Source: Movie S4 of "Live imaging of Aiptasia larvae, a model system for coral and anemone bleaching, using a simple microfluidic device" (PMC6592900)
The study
The authors build a single-layer PDMS microfluidic device with an array of paired triangular traps, in which flowing seawater holds swimming larvae of the sea anemone Aiptasia (Exaiptasia pallida), so that single live larvae and their symbiotic algae can be imaged over time.

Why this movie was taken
It is one of two example time courses (Capture 3) of a larva infected with Symbiodinium (clade A) algae, in seawater without added stressor; the text gives the flow as 100 µL/min. Larvae were 3–5 days old. Transmitted light only, greyscale, no fluorescent marker; one panel. The two large triangles are the trap walls, with a narrow aperture (20 µm design) between them. Algae are about 5–10 µm long. 50 ms exposures, 5 z-slices 3 µm apart, one plane shown (caption: mid-plane; printed label: Plane 0). The printed clock runs from 0 to 19 min 52.5 s over 353 frames, about 3.4 s apart on average. Scale bar 100 µm. Identification rests on file numbering; Movie S3 is a similar recording.

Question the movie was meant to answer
What can be seen of the behaviour of a trapped larva, and of the individual algae inside it, in transmitted light at this frame rate?

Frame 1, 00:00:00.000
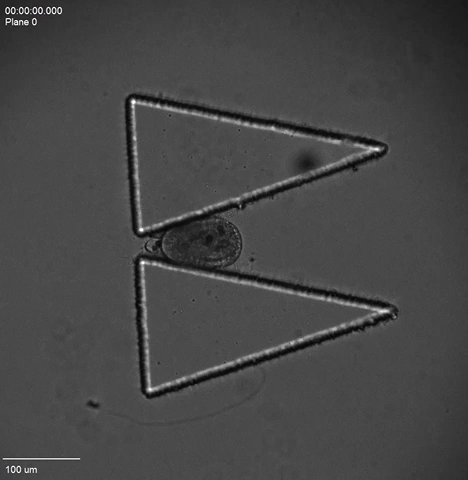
The system is a swimming planula larva of Aiptasia carrying dinoflagellate algae. Such larvae have two cell layers: a ciliated ectoderm, whose beating cilia drive swimming and spinning about the long axis, and an endoderm around the gastric cavity. From other work, larvae take algae in through the mouth, and endodermal cells engulf some and keep them in membrane-bound symbiosomes, where they photosynthesise and feed the host. No stressor is added here, so the recording probes baseline behaviour: whether the held larva keeps moving or changes shape, and whether single algae can be followed or change position inside it.

The larva is now lodged just short of the aperture, presumably pressed there by the flow. It is an intact ovoid about 100 by 65 µm, too wide to pass, touching both walls. A granular rim, clearest at its free end, is probably ectoderm. At least two compact dark bodies inside, about 10 µm across, fit pigmented algae, though without chlorophyll fluorescence neither their identity nor whether they sit in endoderm or cavity is certain. A rounded, membrane-like body with dark contents lies in the aperture beside the larva; it could be debris, shed material or algal remains. One frame cannot show ciliary beating, rotation or which end is oral.

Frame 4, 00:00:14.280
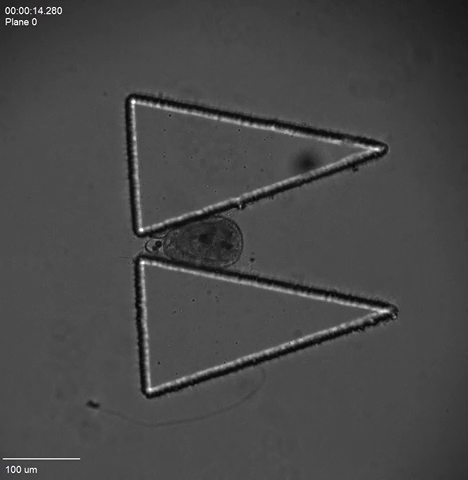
The larva is probably turning about its long axis inside the trap: its ectodermal cilia would still be beating, so the thrust that normally drives swimming now spins a body that cannot advance. The ovoid keeps its place and length while its interior rearranges. The central dark body barely shifts, as expected near the rotation axis, whereas the one near the free end gives way within about 5 s to a dark body some 15–20 µm across the axis, and others come into view. The rim granules also become less distinct. Circulation in the gastric cavity or a contraction could contribute, and frames this sparse cannot prove that each body is the same alga or resolve the cilia.

The end facing the aperture is now more tapered, suggesting that the soft body deforms actively or against the walls. The membrane-like body beyond it stays put, so it does not appear to turn with the larva. Its two round dark inclusions are now clear and alga-sized.

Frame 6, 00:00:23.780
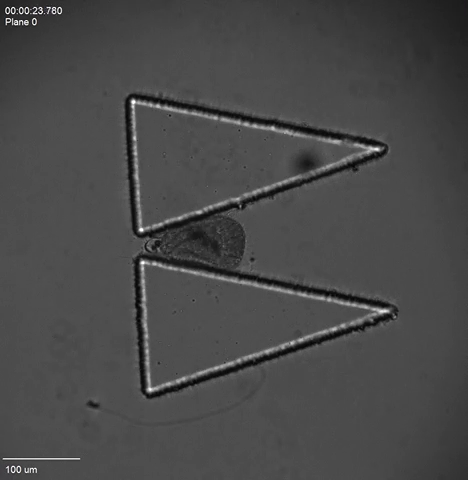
The larva is now changing shape as well as shifting its contents, remoulding from an ovoid into a wedge that fits the trap. Over about 10 s it lengthens slightly, perhaps by 5–10%. Its narrow end draws to a point against the membrane-like body, while the free end broadens and flattens obliquely. Steady flow alone should not keep reshaping a settled body, so contraction of its epithelial cells probably contributes, although turning an irregular body or pressing deeper into the gap could look similar.

At the free end, fine striations now run roughly perpendicular to the surface, as expected of tall, columnar ectodermal cells. Deeper in, the separate dark bodies blur into one oblique band beside a paler curved line, possibly a tissue-layer or cavity boundary. This fits algae overlapping as the body turns or tilts, but some have probably left the focal plane, so individual algae can no longer be followed. The membrane-like body still holds its position.

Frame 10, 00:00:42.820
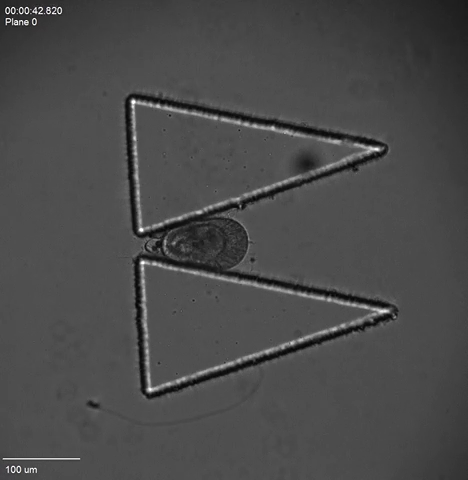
The larva is rounding up again: its wedge shape was temporary, which favours active contraction and relaxation of its epithelial cells over passive jamming. The point at its narrow end blunts mainly in the last 5 s, and the free end becomes smoothly domed while the body stays about 110 µm long.

Its layers now separate clearly. A striated ectoderm, about 30 µm thick at the free end, surrounds a rounded inner mass, probably endoderm and gastric cavity, which holds the dark, presumed algal bodies. These still change between frames, so individuals cannot be followed with confidence. The body has probably also turned to bring this section into focus.

A fine projection persists at the centre of the free end over the last two frames. It may be the apical tuft of long cilia that marks the aboral pole in anemone larvae. Pale folds near the aperture earlier in this interval could be the pharynx. If so, the mouth faces the gap, and the larva, which normally swims aboral end first, is pointing upstream.

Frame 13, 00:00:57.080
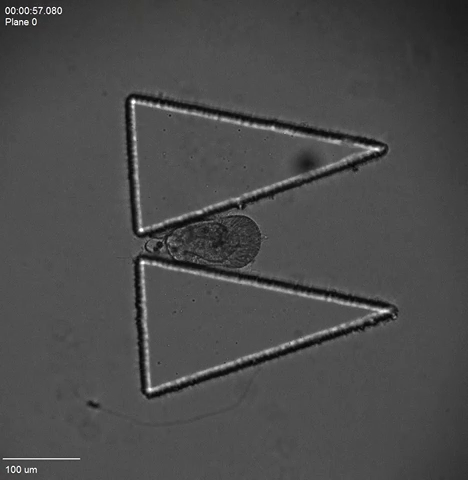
The larva eases away from the aperture and then stretches. Over the first 10 s its whole body shifts about 10 µm upstream with little change in length, opening a gap to the membrane-like body, which stays put and so does not appear firmly attached. Cilia driving it aboral end first could produce this push against the flow, though a change in pressure could too.

In the last 5 s it lengthens to about 125 µm as both ends extend. With no matching loss of width, this could be relaxation, circumferential contraction or tilting of a previously foreshortened body.

The fine projection stays at the middle of the advancing free end while the interior rearranges, strengthening the apical-tuft reading. The inner mass, blurred at 52 s, now has a sharp, wavy outline, probably the ectoderm–endoderm boundary folding or turning into focus. A central dark body gives way to an irregular dark cluster nearer the free end; these may be algae, but identities cannot be carried across frames.

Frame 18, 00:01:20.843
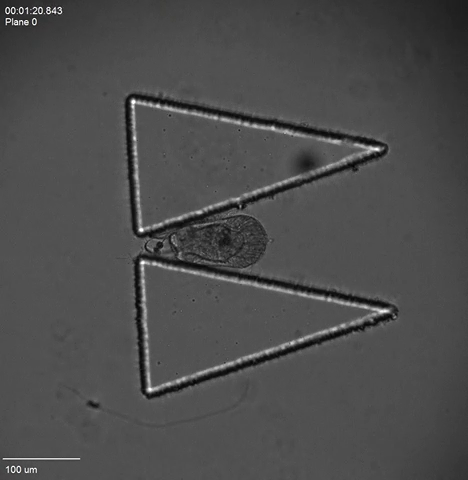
The larva finishes its stretch, then holds its position and shape and almost stops turning. Over the first 10 s the free end advances several micrometres upstream while the narrow end retreats less, so the body lengthens by roughly 5%. It then changes by only a few micrometres for 14 s, suggesting that ciliary thrust, flow and wall contact are close to balanced. The fine projection stays at the free pole but changes angle, as a flexible apical tuft could.

Inside, the dark cluster keeps nearly the same distance from the free end, about 55 µm, while its outline alters little. The wavy ectoderm–endoderm boundary along one flank also returns in nearly the same form in each sharp frame, blurring only at 1:16, when the focus softens. The same section therefore stays in view for over 20 s, and the body is probably not rotating appreciably. Ciliary rotation and thrust need not stop together, but wall contact could also be holding the body still. A group of algae held in endoderm would stay put in this way, whereas free circulation in the cavity fits less well. The smaller dark bodies toward the narrow end are less constant. The membrane-like body and its inclusions remain in the aperture.

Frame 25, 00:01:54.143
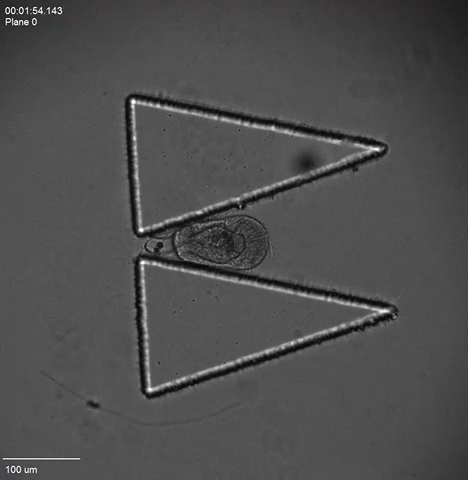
The larva keeps station but goes on rearranging inside. Its free end moves only a few micrometres, no more than frame-to-frame variation, while the narrow end draws back about 5 µm and rounds off. The pale, lip-like fold there tilts and flattens into a smooth edge by 1:49. This could be oral tissue closing or retracting, or simply turning out of the section.

From about 1:35 the inner mass regains a sharp boundary, and by 1:54 it forms a nearly closed teardrop inside a continuous outer layer, still about 30 µm thick at the free end. This fits endoderm enclosed by ectoderm, seen near the midline. The dark cluster stays inside it but spreads into several lobes toward the narrow end. Algae held in endoderm that folds or turns would do this, though cavity contents are not excluded.

The fine projection now lies bent along the free surface as long, hair-like strands, strengthening the apical-tuft reading. Single ciliary beats remain unresolved.

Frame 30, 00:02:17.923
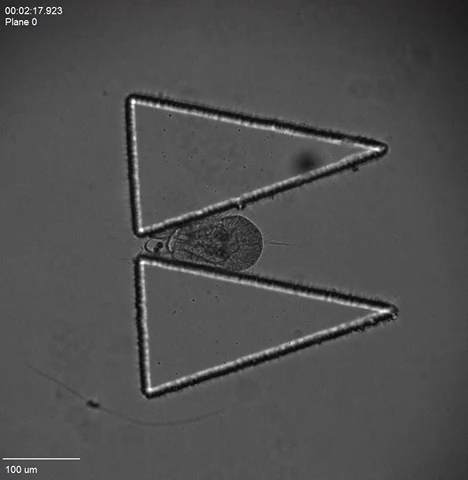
The larva gives back some ground: its free end drifts about 9 µm toward the aperture, so flow probably gains slightly on ciliary thrust. Its narrow end moves less steadily. It eases toward the gap until 2:08, draws back about 6 µm by 2:13 as the body briefly shortens by roughly 5%, then advances again. This could be a small longitudinal contraction and relaxation, or tilt.

The inner mass is sharply outlined at 2:08 but indistinct at 2:03 and again by 2:17, as expected if an irregular endoderm keeps turning through the focal plane. The dark cluster compacts at 2:13, then separates into bodies on both sides of the axis. The presumed algae therefore stay in the same region while their arrangement changes, but individuals remain untraceable.

The projection, bent along the surface at 2:08, now extends about 45 µm straight upstream from the free pole. That long, flexible, repeatedly reoriented form strongly supports an apical tuft. Because it points into the presumed flow, it is probably stiff or actively held, not simply swept back.

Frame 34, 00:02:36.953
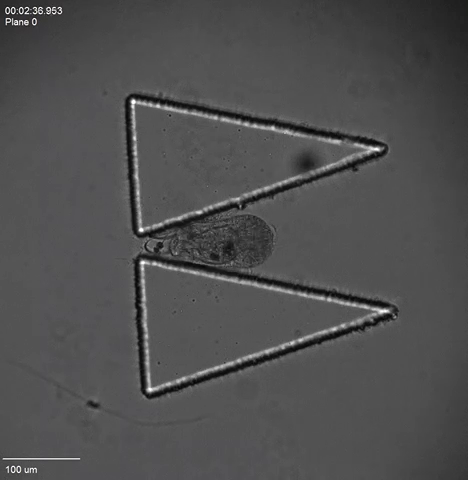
The larva stretches again, and this time mostly from its free end. That end advances about 15 µm upstream, faster in the last 10 s, while the narrow end stays within a few micrometres of its place. Length therefore rises by roughly 10%, to about 130 µm, with slight narrowing. Circumferential contraction against fluid-filled tissue probably contributes, as late Nematostella larvae also contract with a muscular–hydraulic system (PMC13499137); ciliary thrust may help.

The inner mass is sharply bounded at 2:22, then loses its outline as the body probably turns part of the way round. A compact dark body about 15 µm across stands out at 2:32, joined by a smaller one nearer the aperture at 2:36. The larger keeps the 55–60 µm distance from the free pole seen earlier, supporting algae held in tissue; its size suggests a clump rather than a single alga.

The presumed apical tuft is straight upstream until 2:27, though faint at 2:22. At 2:32 only a small dark body marks its place just outside the pole, and by 2:36 the tuft lies bent along the surface. The dark body is probably the tuft curled up or seen end-on, although a passing particle could look the same. The tuft is therefore not simply held stiff, as suggested earlier.

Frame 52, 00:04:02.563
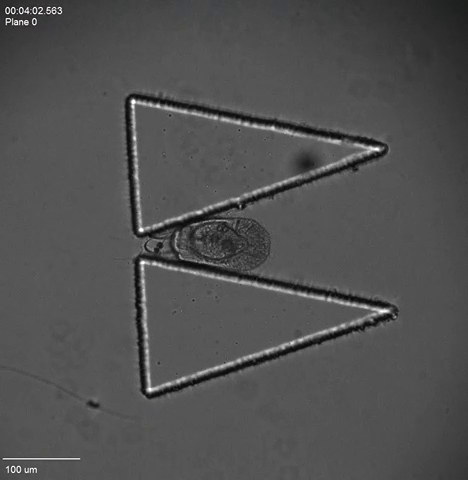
The larva turns back on itself, then partly reverses its last stretch and settles. The compact dark clump persists to 2:51 but is gone from this plane by 3:05. In between, the interior passes back through views it showed on the way in: 2:56 resembles 2:32, and 3:01 resembles 2:27. A body rocking about its long axis would do this, carrying algae held in endoderm out of focus, so their disappearance is not evidence of expulsion. Such a reversal implies that rotation is not a fixed, one-way result of ciliary beating here; wall contact or a change in beating could cause it.

The larva holds its length until about 3:19, then its free end draws back about 5 µm within 15 s and stays there, while the narrow end hardly moves. This roughly 5% shortening fits gentle longitudinal contraction or relaxation of an earlier squeeze, though tilt could contribute.

The narrow end changes from a folded tip to a pale, flattened edge. From 3:34 to 3:48 pale lines funnel inward from it, as a mouth leading into a pharynx would look; by 4:02 the edge is smoother and the inner mass rounds off behind it. This strengthens the oral reading, although turning alone could hide the funnel. At 4:02 a diffuse dark cluster again lies 55–60 µm from the free pole, beside rounded, alga-sized bodies, all inside the sharply bounded inner mass.

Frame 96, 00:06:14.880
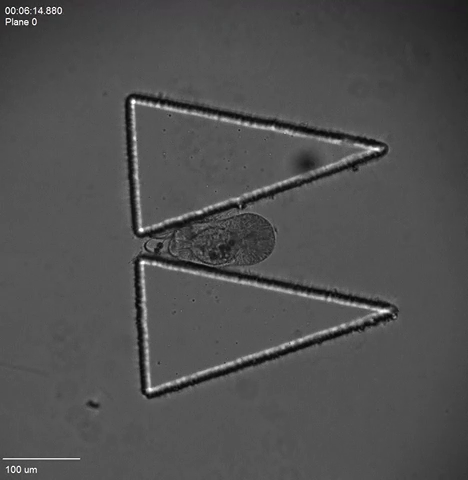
The larva turns about its long axis one way, pauses, and then turns back. From 4:12 a group of dark, alga-sized bodies, about 7–10 µm each, crosses from near one wall to the other, opening into three recognisable groups at 4:31–4:45 and sinking from focus by 5:00. For about 40 s, to 5:42, the interior then hardly changes. From 5:58 the bodies come back into focus beside the wall where they vanished, and by 6:14 they again look as they did near 4:50. The views return in reverse order, so the body has reversed its rotation rather than completed a turn. Because the groups keep their spacing throughout, they are probably algae fixed in endoderm, and can be followed for tens of seconds. None is seen leaving.

The larva also lengthens moderately, to about 130 µm. Its free end advances about 6–8 µm, mostly before 5:13, while its narrow end moves only a few micrometres. Circumferential contraction and ciliary thrust could together do this.

By 5:43 the ectodermal striations fan out beneath the free pole, and the striated cap looks nearer 50 µm deep than the earlier 30 µm. The ectoderm may have thickened, or the inner mass withdrawn, but an off-axis section of a turning body is at least as likely. A small nub at the pole from 6:01 is probably the folded apical tuft.

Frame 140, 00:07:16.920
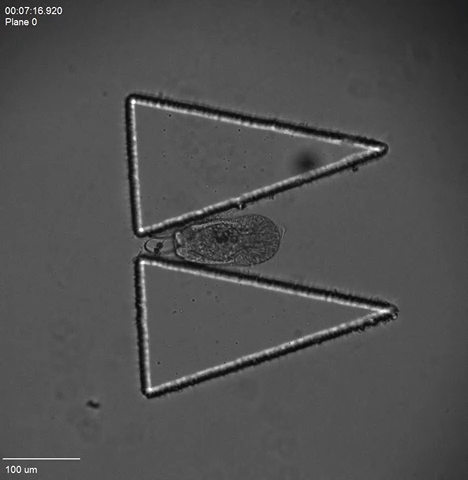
The larva makes a partial turn about its long axis and then stops. Three groups of dark, alga-sized bodies stay in focus and cross together from one wall toward the other, each recognisable in every frame from 6:15 to about 7:00. The fastest moves roughly 30 µm in 30 s. They pass through the views seen between 4:50 and 4:12, but in the opposite order, so this is the reverse rotation. Moving together with kept spacing, they are probably algae fixed in endoderm, not cavity contents being stirred. After 7:02 they sit as one cluster near the wall and barely change, so rotation has paused. None is seen leaving.

Meanwhile the larva backs a little further from the aperture. Over the minute its free end creeps about 5–8 µm upstream, with length near 130–135 µm. That fits ciliary thrust slightly exceeding flow and wall drag, though weaker flow would look the same.

From 6:45 the retreating end squares off between two pale, lip-like lobes, supporting the mouth reading. At 6:50 a tongue-like boundary reaches well into the deep striated cap. Endoderm therefore probably extends there, and the cap is at least partly an off-axis section. The apical tuft is mostly a thin veil along the free pole, but lifts away from it at about 7:00.

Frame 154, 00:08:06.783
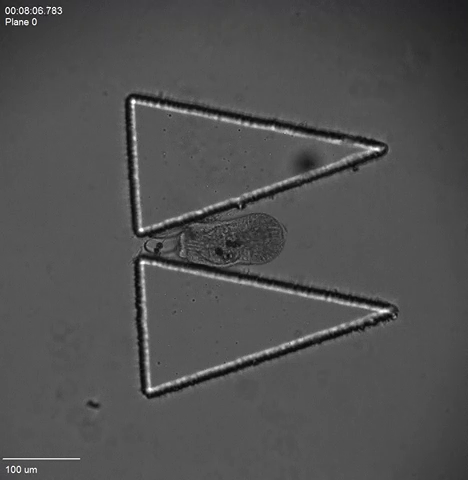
The larva stays paused and then turns back the other way. For about 17 s, to 7:33, it holds its place and length, and the dark, alga-sized bodies keep the same arrangement.

From about 7:38 the cluster opens out and the three groups retrace the path they took between 6:15 and 7:00. At 7:57 they lie on both sides of the axis, much as at 6:29, and at 8:01–8:06 they look as they did near 6:20–6:25. A body rocking about its long axis, with algae fixed in its endoderm, explains this return through the same views; endodermal folding would not be expected to restore them in reverse order. The larva thus turns in bouts and can change direction, perhaps because ciliary beating changes, perhaps because the walls catch an uneven body. Groups can now be matched across the reversal. None is seen leaving.

The mouth-like lobes merge into one pale edge and lengthwise lines appear behind it, while the cap loses its clear radial striations, as expected of a new section through a turned body. In the last 10 s the larva also shifts a few micrometres upstream at nearly unchanged length, as renewed ciliary thrust would do, though a drop in flow remains possible. A waist now marks where the inner mass meets the cap, perhaps a local contraction.

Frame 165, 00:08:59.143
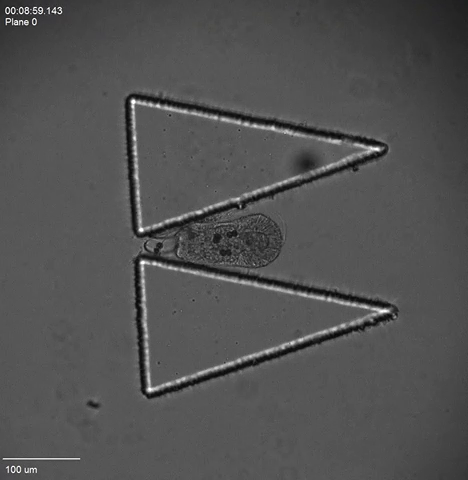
The larva holds station while it turns on a little and then reverses again. Both ends stay within about 5 µm, and length remains near 130–135 µm. The algae sink from focus toward one wall by 8:16–8:30, when two lip-like lobes stand out at the probable oral end. From 8:35 they come back on that same side, and the views of 7:43–8:30 return in reverse order. The body has therefore changed its direction of rotation once more, rather than gone round.

From 8:49 to 8:59 three groups of dark bodies keep recognisably similar spacing while shifting together about 10 µm toward the other wall. This coherent movement fits algae carried in endoderm better than cavity contents swirling freely, and lets groups be matched through the turn. None is seen leaving.

A rounded structure about 30 µm across now lies beneath the free pole, perhaps the blind end of endoderm or cavity, with only about 20 µm of tissue beyond it. The earlier 50 µm cap was therefore probably at least partly an off-axis section, not lasting ectodermal thickening. The presumed apical tuft points upstream at 8:40–8:45, then lies curved along the pole by 8:59.

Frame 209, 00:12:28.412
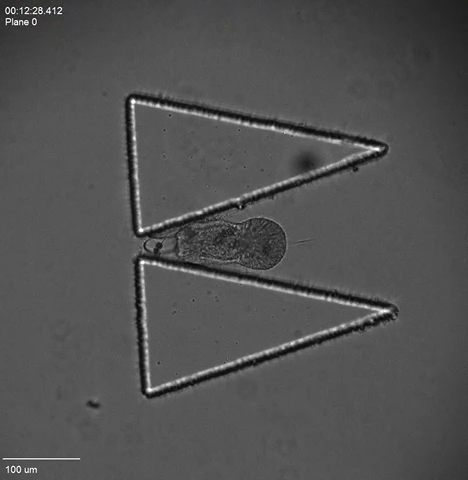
The larva settles into steady rotation about its long axis. It turns slowly after 8:59 and nearly pauses from about 9:46 to 10:05. From 10:10 the same sequence repeats: the algae come into focus beside one wall, cross the axis as three recognisable groups, fade near the other wall, and return as blurred rings crossing back on the far side of the body. The view at 10:24 recurs at 11:03, so one turn takes about 38 s, and further turns follow to 12:28. Algae fixed in turning endoderm would do this, now always in one direction. Groups can be matched from turn to turn, and none is seen leaving.

A waist has also formed. A rounded aboral bulb about 65–70 µm wide joins the oral part through a neck nearer 50 µm, clear of the walls, so pinching by the trap is unlikely. Sustained circumferential contraction probably contributes; in Nematostella, larvae swimming straight also often show some constriction toward the apical tuft (PMC13499137). The bulb swings toward one wall and back in step with the turning, so the body is bent as well. The oral end stays put and length is about 135–140 µm.

Striations fan through the bulb around a dark spot about 10 µm across, which travels with it and could be a lone alga. An inner boundary encloses the spot whenever the algae are in sharp focus, as at 10:24, 11:03 and 12:14, and is hidden at other angles. Endoderm therefore probably reaches into the bulb, and the deep cap is largely an off-axis section. The apical tuft is alternately straight upstream, as at 9:46–10:10 and 12:28, and bent along the pole.

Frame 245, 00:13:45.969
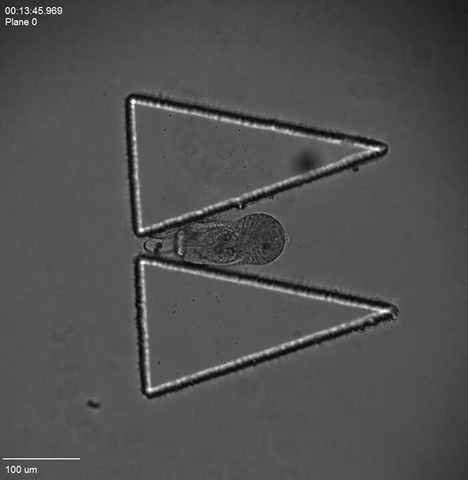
The larva keeps turning about its long axis in one direction, and frames 1.4 s apart now show the whole turn. From 13:15 the presumed algae, sharp and dark, cross from one wall to the other until about 13:36. They then blur into pale-centred rings and cross back from 13:37 to 13:50, as bodies carried round the far side of the axis would. The aboral bulb swings about 10 µm between the walls in step with them, leaning one way while they lie on the other side, and the oral end stays put. One turn takes about 36 s. The steps in between appear in order, so faster turning is not being missed. At the body surface this is only about 6 µm/s, probably because flow and wall contact load the beating cilia. Active side-to-side bending would not carry the algae through the focal plane and back.

The waist is deep at 13:45 but shallow at 13:29, so it is probably partly a one-sided bend carried round by the turning rather than only circumferential contraction.

At 13:20–13:32 inner boundaries extend into the bulb around the dark spot, supporting endoderm reaching there and the spot being a lone alga. No alga is seen leaving.

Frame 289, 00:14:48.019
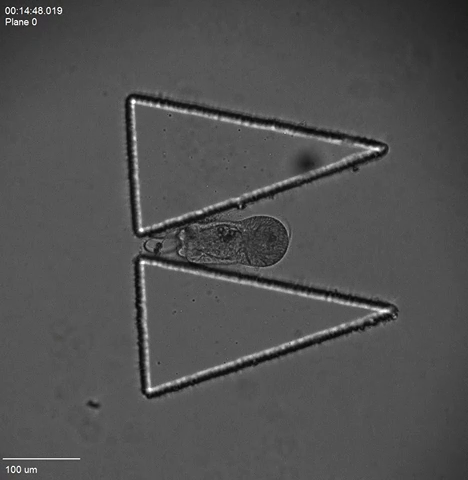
The larva keeps turning about its long axis at about 34–35 s per turn, and its internal views repeat closely. At 14:04 and again at 14:38 the aboral bulb leans toward one wall, with four or five alga-sized dark bodies in nearly the same arrangement; in between they cross the axis out of focus and return. Frames 1.4 s apart show each intermediate step, so turns two or three times faster are excluded. Because the pattern comes back, the algae are probably fixed in endoderm, and single ones may be matched from turn to turn. None is seen leaving.

The presumed apical tuft is partly carried round by the turning. It lies bent toward one wall at 13:51–13:57, shrinks to a dark nub at the pole at 14:00–14:03, and lies toward the other wall by 14:06–14:14. A bent tuft seen from the side, then end-on, then from the other side would look like this. It also changes posture by itself: from 14:17 to 14:31 it straightens about 35 µm upstream, before the dark nub returns at 14:34–14:40, at the same stage of the turn. Active stiffening of the cilia or changing flow could straighten it. The waist persists in most views, so some circumferential contraction probably remains alongside the bend.

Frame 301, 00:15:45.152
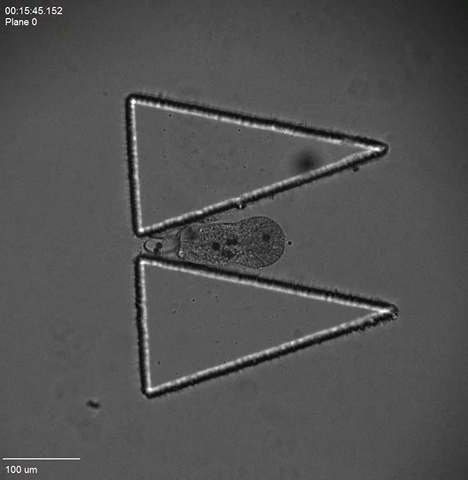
The larva goes on turning about its long axis, at about 33–38 s per turn, so the pace is little changed. The view at 14:57 returns at about 15:31. In between, the bulb and the algae exchange sides, and the bodies pass from blurred rings to sharp and back in the same order as before, so no faster turn is hidden. The group spreads and tightens with each view but stays on the oral side of the neck, as algae fixed in endoderm would. None is seen leaving.

The dark spot in the bulb sharpens, blurs and crosses the axis in step with the turning. At 15:45 it is as compact as the other bodies, strengthening the lone-alga reading.

The free end draws back gradually by about 4–6 µm while the oral end holds, a slight shortening, and the waist is shallower by 15:45. The presumed apical tuft lies bent toward each wall in turn, then is mostly straight, about 35 µm long, from 15:16 to 15:40. At 15:45 a dark body about 5 µm across stands just outside that pole. A similar nub appeared there at 14:00 and 14:34, at the same stage of the turn, so this is probably the tuft curled up or seen end-on rather than a passing particle. Since the probable mouth is at the other end, it is not evidence of expulsion.

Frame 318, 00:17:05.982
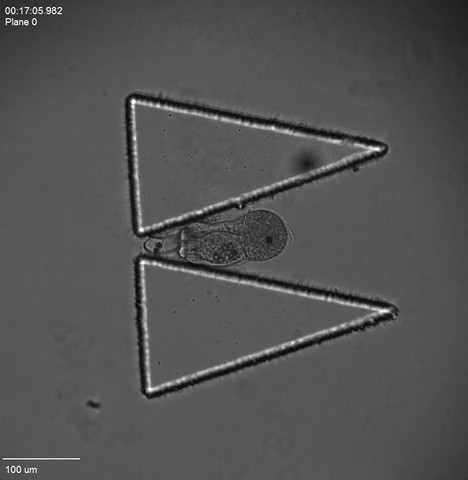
The larva keeps turning about its long axis, but more slowly, at about 48–50 s per turn. At 15:50 and again at 16:37 three groups of dark bodies lie in nearly the same arrangement across the axis. Near 16:00 and 16:50 they cluster toward one wall while the bulb leans to the other, and by 16:18 and 17:05 both have reversed. Every stage between these views appears, in the same order as in the earlier turns, so a faster turn is not being mistaken for a slow one. Cilia working less hard, or more wall drag, could slow it. Because the pattern returns intact, the presumed algae are probably fixed in endoderm, and single ones can be matched between turns; none is seen leaving.

The bulb is not wholly remade by turning. Rounded inner boundaries surround its dark spot at 16:37 and 16:51, supporting endoderm reaching there, and the neck deepens again by 17:05, a bend with perhaps some contraction. Length and position hold.

The presumed apical tuft again follows the turn. It lies toward one wall at 15:50–16:04, toward the other at 16:14–16:18, straightens to about 45 µm upstream at 16:23, and is a dark nub at 16:28–16:37 before bending along the pole once more. The nub has now returned at the same stage of several turns, so it is probably the tuft, not a particle.

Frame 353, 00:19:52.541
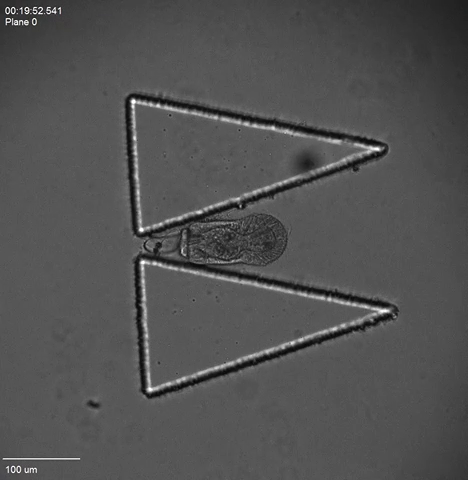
The larva keeps turning about its long axis in the same direction, first faster and then more slowly. From 17:06 to about 18:40 each turn takes about 38 s: the view at 17:53 returns at 18:31. After that the turns lengthen to about 48–52 s, with the view at 18:55 returning at 19:48. The pace therefore varies by about a third within minutes while length and place hold, as changing ciliary drive or wall drag would allow. The bulb appears to swing less toward the end, so the body has probably straightened a little.

The endoderm appears to reach well into the bulb. A rounded boundary encloses the dark spot at 18:26, and by 19:52 an hourglass-shaped inner mass runs through the neck. The neck is present even in these straighter views, so some circumferential contraction probably persists.

The same groups of alga-sized bodies pass sharply through focus once in every turn, last at 19:19–19:29, and are diffuse at 19:52, as expected when turning endoderm carries them out of the plane. None is seen leaving. The presumed apical tuft still follows the turn, bent toward each wall alternately and reduced to a dark nub at 17:58, 18:36 and 19:29. It also straightens upstream, most clearly at 17:39–17:54 and 18:31.

